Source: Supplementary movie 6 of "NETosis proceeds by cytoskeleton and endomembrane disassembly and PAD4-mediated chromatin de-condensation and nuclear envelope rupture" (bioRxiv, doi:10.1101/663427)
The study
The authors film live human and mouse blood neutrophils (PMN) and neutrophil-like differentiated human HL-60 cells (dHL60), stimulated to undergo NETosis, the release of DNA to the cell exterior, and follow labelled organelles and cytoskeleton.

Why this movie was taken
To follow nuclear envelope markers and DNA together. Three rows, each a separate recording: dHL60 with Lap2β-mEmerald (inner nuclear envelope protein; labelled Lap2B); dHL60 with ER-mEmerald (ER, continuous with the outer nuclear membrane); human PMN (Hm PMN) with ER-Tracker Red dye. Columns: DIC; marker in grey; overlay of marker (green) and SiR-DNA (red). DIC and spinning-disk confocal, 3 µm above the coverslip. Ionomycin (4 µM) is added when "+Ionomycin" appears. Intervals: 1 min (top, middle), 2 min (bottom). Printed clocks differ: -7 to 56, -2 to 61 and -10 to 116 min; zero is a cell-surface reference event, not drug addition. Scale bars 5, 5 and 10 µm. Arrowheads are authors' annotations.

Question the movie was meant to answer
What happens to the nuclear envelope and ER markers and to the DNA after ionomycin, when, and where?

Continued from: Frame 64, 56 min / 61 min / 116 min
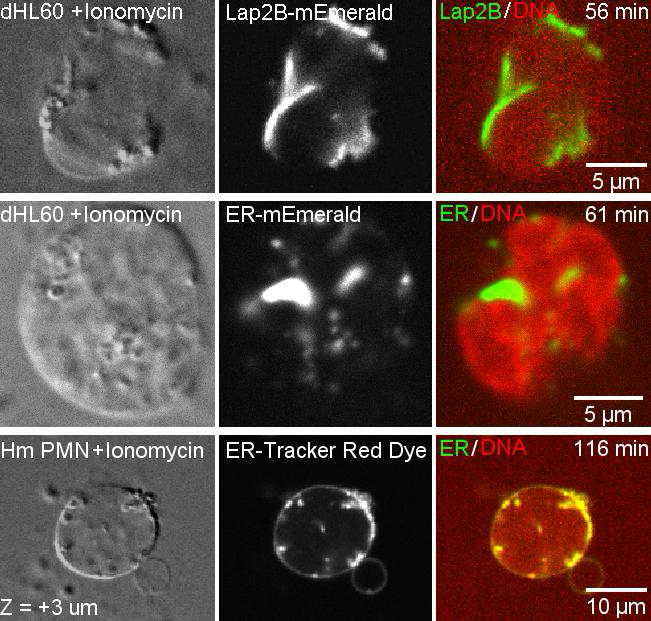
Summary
Neutrophil chromatin must pass the nuclear envelope, the cytoplasm and the plasma membrane to become a NET. Over these recordings the first barrier fails and DNA fills the cytoplasm, but no clear extracellular release is seen. In the ER-mEmerald dHL60 cell, the surface swells at -1 min and ER is already fragmenting at -1 to 2 min, while a perinuclear rim still holds the DNA. All three nuclei then lose their folds without widening in the dHL60 sections: the Lap2β nucleus unfolds mostly between 1 and 4 min, and the PMN nucleus becomes nearly spherical by 18–22 min. The envelopes open locally after 13 min (Lap2β), after 17 min (ER-mEmerald) and at 24–26 min (PMN), and DNA pushes through. The Lap2β envelope tears again at about 22–26 min, leaving stiff-looking pieces. The PMN's section grows from about 120 µm² before rupture to about 220 µm² by 74 min; its DNA fills the cell by 72 min, then changes little to 116 min inside a closed outline. Known PAD4-driven histone citrullination, which unfolds chromatin in other cells (PMC3463874), probably promotes swelling, and a weakened lamina may let it tear the envelope; neither was measured.

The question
After ionomycin, ER vesiculates first (ER-mEmerald, by 2 min), nuclei round, then the envelope opens at discrete sites and DNA enters the cytoplasm. The 15/20/34 min frame shows this best: Lap2β is missing at one lobe tip, and the ER markers have gaps with DNA between them. Relative to the drug, opening came about 15–16 min (Lap2β), at least 19 min (ER-mEmerald) and 28 min (PMN) later. Later frames (35/40/74 and 56/61/116 min) show persistent Lap2β pieces, clumped ER and spread DNA. The surface changes too: DIC contrast drops at 0–1 min in the ER-mEmerald cell and at 18–19 min in the Lap2β cell, which fits cytosol leakage behind a membrane that still confines DNA. The movie answers clearly for nuclear rupture, but only partly overall: there is one cell per marker, one optical section, defocus around drug addition, and no resolved extracellular release.

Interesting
First, the ER-mEmerald rim became beaded and gapped by 14 min, while the DNA edge stayed smooth until 17 min. ER and outer membrane may vesiculate over an inner barrier that still holds. I am only moderately sure, because the gaps could be uneven marker, and fixed neutrophils given a calcium ionophore lost outer- and inner-membrane proteins together (PMC11384698). Imaging ER, Lap2β and lamin together in one cell, with electron microscopy at this stage, would test it.

Second, the Lap2β nucleus unfolded before tearing while its section shrank slightly, and the ER-mEmerald nucleus did the same. Folds may be a membrane reserve used as a flattened nucleus rounds up, before swelling chromatin raises tension. Confidence is low without volumes. Three-dimensional imaging with a PAD4 inhibitor or altered lamin levels would test it.

Third, Lap2β stayed on bright sheets for over 40 min after the first tear, and new tears opened after pressure could have escaped. This suggests progressive lamina weakening and rupture rather than mitotic-style dispersal into ER; in another recording of this study, Lap2β and lamin B1 are lost at the same gap. I am fairly sure of persistence, less of the cause. Photobleaching recovery of Lap2β and lamin on the pieces would show whether they stay bound to each other.

